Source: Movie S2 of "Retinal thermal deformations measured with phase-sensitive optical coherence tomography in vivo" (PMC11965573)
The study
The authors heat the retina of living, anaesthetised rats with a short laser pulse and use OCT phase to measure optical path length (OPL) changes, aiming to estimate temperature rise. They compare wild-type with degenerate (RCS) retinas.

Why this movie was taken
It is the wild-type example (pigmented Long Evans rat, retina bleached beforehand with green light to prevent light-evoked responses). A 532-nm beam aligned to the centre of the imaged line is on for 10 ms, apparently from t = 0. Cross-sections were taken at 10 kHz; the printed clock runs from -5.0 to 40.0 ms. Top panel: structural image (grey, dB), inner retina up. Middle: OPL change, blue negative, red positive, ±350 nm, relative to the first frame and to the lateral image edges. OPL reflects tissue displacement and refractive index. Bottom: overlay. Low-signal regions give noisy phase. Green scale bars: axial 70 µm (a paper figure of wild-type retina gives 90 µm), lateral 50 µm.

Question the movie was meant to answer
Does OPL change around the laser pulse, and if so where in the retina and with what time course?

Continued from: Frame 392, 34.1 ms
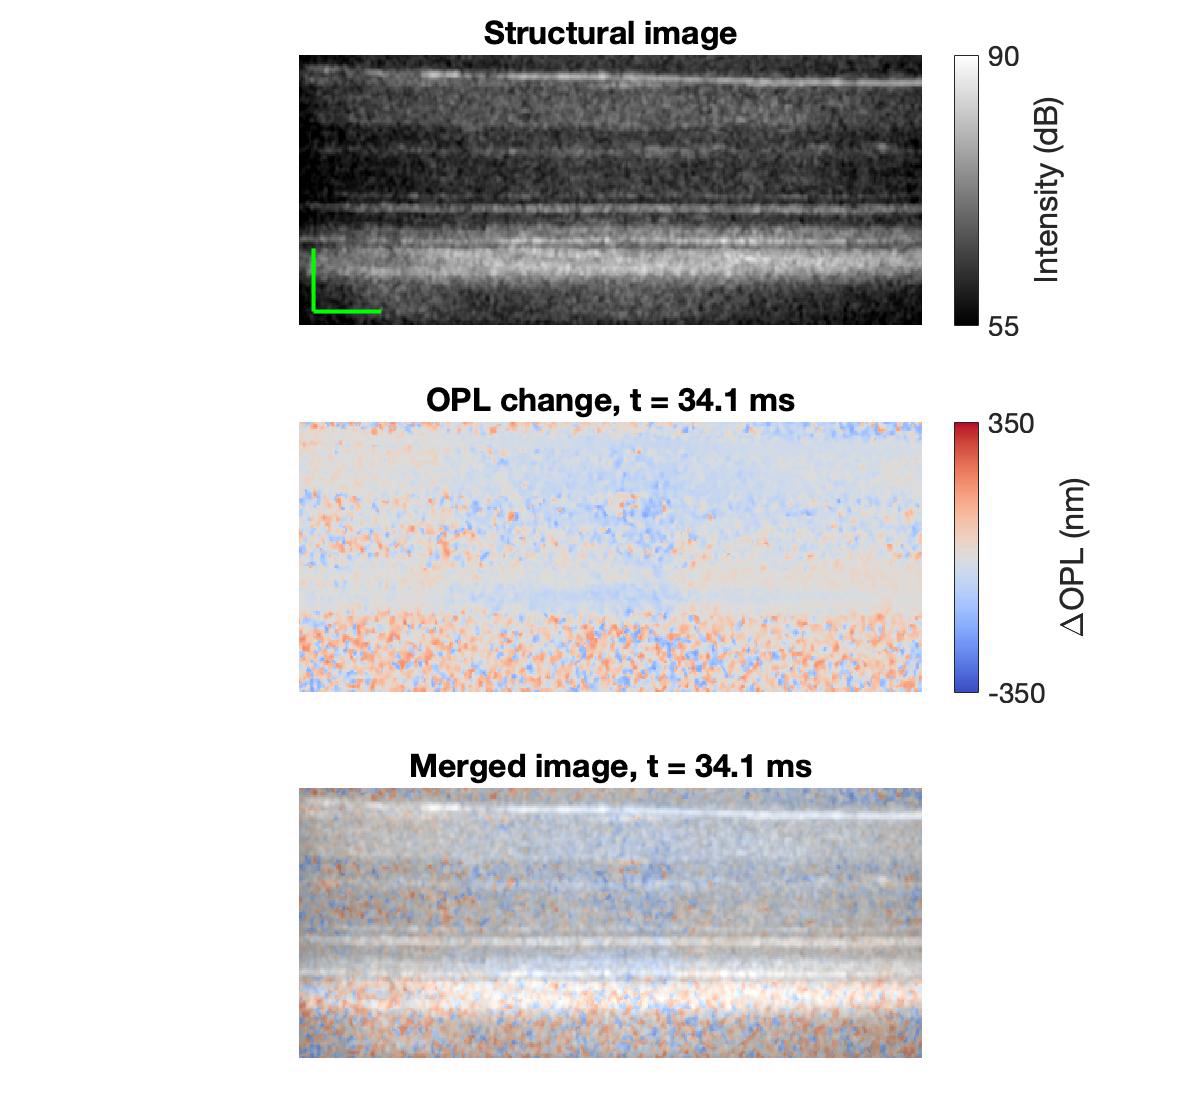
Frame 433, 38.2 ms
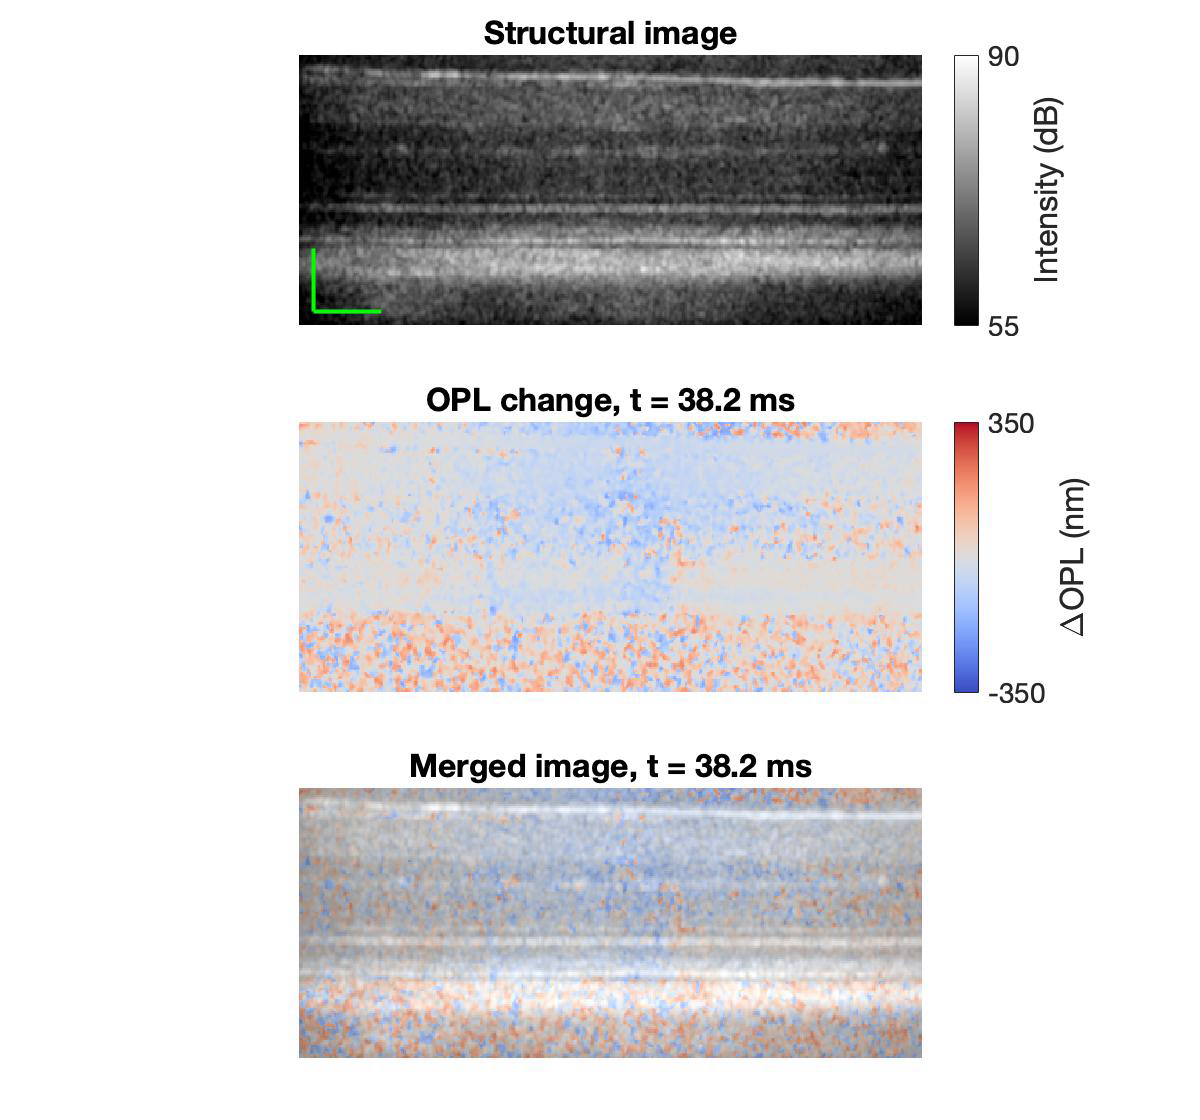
The outer retina has lost a little more of its residual response: beside the central column, the negative path change at the outer-segment tips and RPE contact is fainter and patchier, about 40–50 nm. The drop barely exceeds the flicker, but fits the last heat draining slowly.

The narrow central column is clear again. From about 35.5 ms it runs more plainly from the inner nuclear layer through the probable external limiting membrane and inner/outer segment junction to the RPE, and a thinner one reappears on one flank. Both places were already disturbed before the pulse, and diffusing heat would not keep such sharp sides tens of milliseconds after it. Light delayed in overlying capillaries would mark everything below, so blood flow is the likelier cause. Positive specks recurring under the nerve-fibre layer and at the inner plexiform/inner nuclear border suggest where those vessels lie.

The broader inner plexiform shift persists at about 50–65 nm, more evenly centred again, and the path between it and the inner/outer segment junction is still about 40 nm longer than before the pulse. It is too wide for one capillary, so residual warming or slow mechanical relaxation remains possible.

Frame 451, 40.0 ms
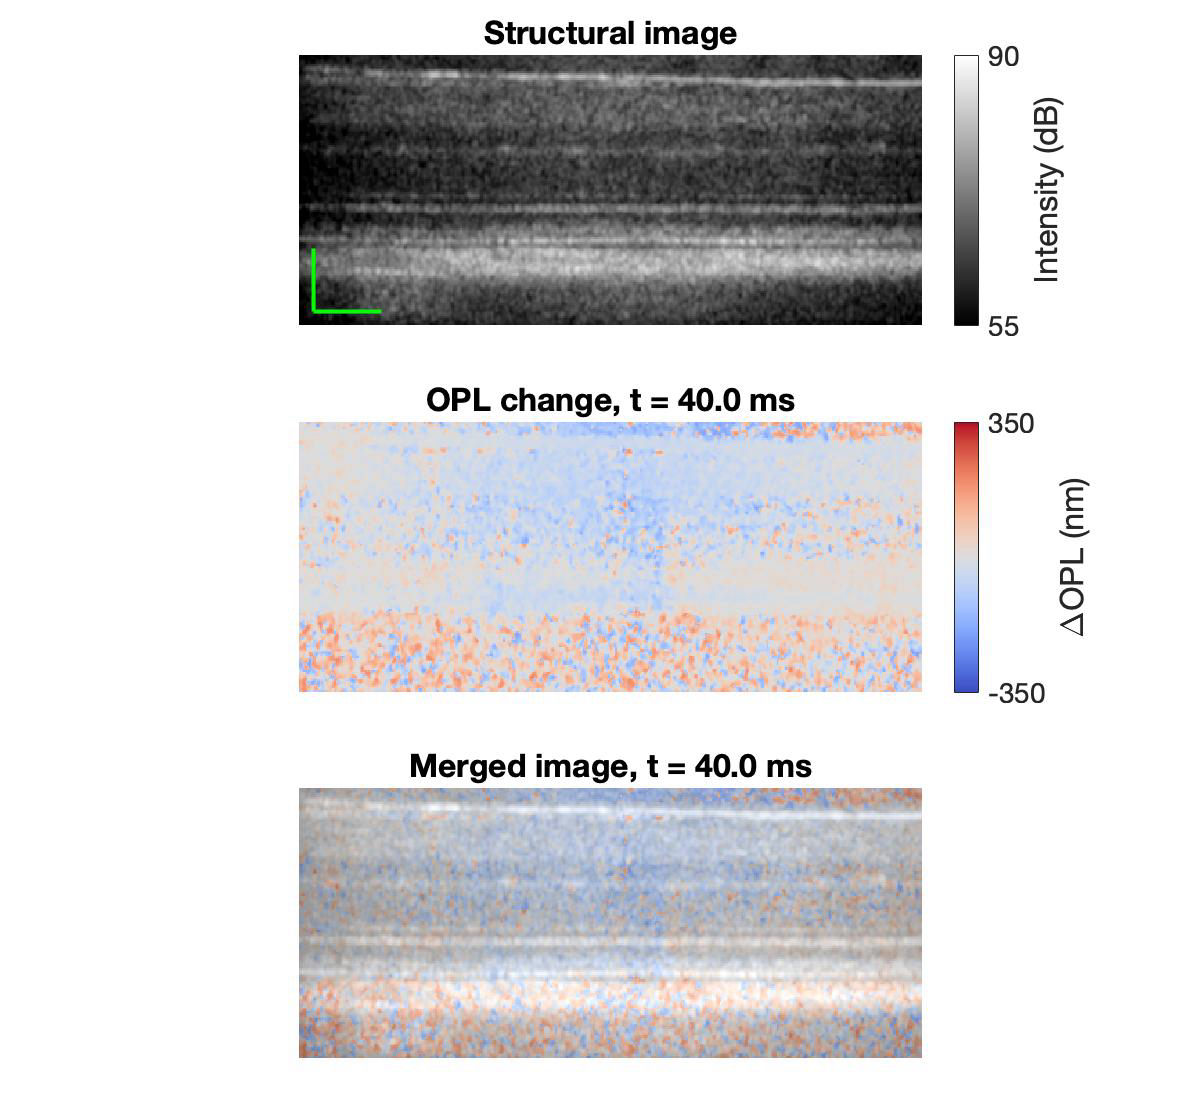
The outer retina ends the record nearly recovered but not fully back to baseline. The negative path change at the outer-segment tips and RPE contact stays near 40–55 nm, against roughly 300 nm at laser-off. For a heated zone about 140 µm wide, diffusion takes roughly 10 ms, so a small warm remainder 30 ms after the pulse is plausible, as is slow mechanical relaxation. Layer reflectivity is unchanged, with no visible coagulation, though later damage cannot be excluded.

The central column keeps its sharp side down to the RPE, which still favours blood in an overlying vessel over heat. The small positive patch beside it in the nuclear layers fades from about 39 ms, probably shifting flow or speckle.

The inner plexiform layer keeps a broad negative shift above the beam, about 55–65 nm, down from its largest value of about 90 nm near 23–25 ms. It is recovering, but more slowly than the outer retina did. A rise and fall that lag the outer response suggest a delayed effect of the pulse, by residual warming or slow relaxation; slow non-uniform tissue motion cannot be ruled out from one recording.

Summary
In this bleached rat retina, melanin in the RPE and choroid probably turned most of the absorbed 532-nm light into heat, which spread into the outer segments. Optical path was near baseline from -5 to 0 ms. From about 0.4 ms a negative change appeared under the beam at the outer-segment tips and their RPE contact. It grew throughout the pulse to roughly 300 nm, with a core about 120–140 µm wide. The RPE line beneath changed less (about 180 nm), and the inner/outer segment junction much less, so the path across the outer segments shortened, through compression, falling refractive index or both.

The neural retina above was also lifted. From the nerve-fibre boundary to the inner/outer segment junction, the layers shifted together by about 20 nm at 0.8–1.4 ms, held 20–45 nm during the pulse, and let go within about 1–2 ms of laser-off. The outer response recovered from 10 ms, fast then slowly: about 245 nm at 11.1 ms, 175 nm at 13.6 ms, 110 nm at 18.8 ms and 40–55 nm at 40 ms, without broadening. After laser-off the inner plexiform layer shifted again, rising from about 15 nm at 12 ms to 90 nm at 23–25 ms and falling to about 60 nm by 40 ms, while the inner/outer segment junction stayed within about 30 nm of zero. Layer reflectivity showed no coagulation.

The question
OPL does change around the pulse, and the movie answers this clearly for the outer retina. The baseline at -5.0 and 0.1 ms, onset by 1.4 ms, peak at about 10.0 ms and partial recovery at 11.1–40.0 ms show a negative response centred on the outer-segment tips and RPE contact. Its start and reversal follow laser-on and laser-off, as do those of the smaller shared lift of the layers above (1.4, 6.5, 11.1 ms).

The answer is partial elsewhere. The late inner plexiform shift (18.8, 24.6, 40.0 ms) is visible but unexplained, nuclear layers are noisy, and choroidal phase is mostly unreadable. Temperature cannot be read directly, because displacement and refractive index are mixed, and one recording lacks a no-laser control.

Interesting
1. The inner plexiform layer shifts late, peaking some 13 ms after laser-off, while the path between it and the inner/outer segment junction lengthens by up to about 85 nm. Delayed warming of photoreceptor nuclei or slow relaxation could cause this; slow non-uniform motion is less likely. In the companion recording from a degenerate RCS retina, the inner layers shift up to about 150 nm during the pulse but recover straight after it, so the delay may depend on an intact photoreceptor layer. Confidence in a pulse-related cause is moderate. Repeated pulses, sham trials and recordings lasting hundreds of milliseconds would test this.

2. The outer-segment path shortens while its inner boundary barely moves. This could reveal how compliant outer segments are against swelling RPE, or mainly an index change. Confidence is high in the shortening, low in the mechanism. Light-triggered contraction of rat rods persists for seconds in dark-adapted eyes (PMC12775420), unlike the prompt recovery here, and the RCS retina's degenerated outer layer shows a similar change of about 285 nm, so heat is the better explanation; a small residual light response could still hide in the late remainder. Varying pulse duration and energy, with a thermomechanical model, and differently bleached eyes would help.

3. A narrow column beneath an intermittent bright spot at the inner plexiform border is disturbed before the pulse, down to the photoreceptor bands, and sharp-sided later. Red cells in capillaries could cause this; confidence is moderate. OCT angiography of the same line, or recordings during briefly halted flow, would test it.

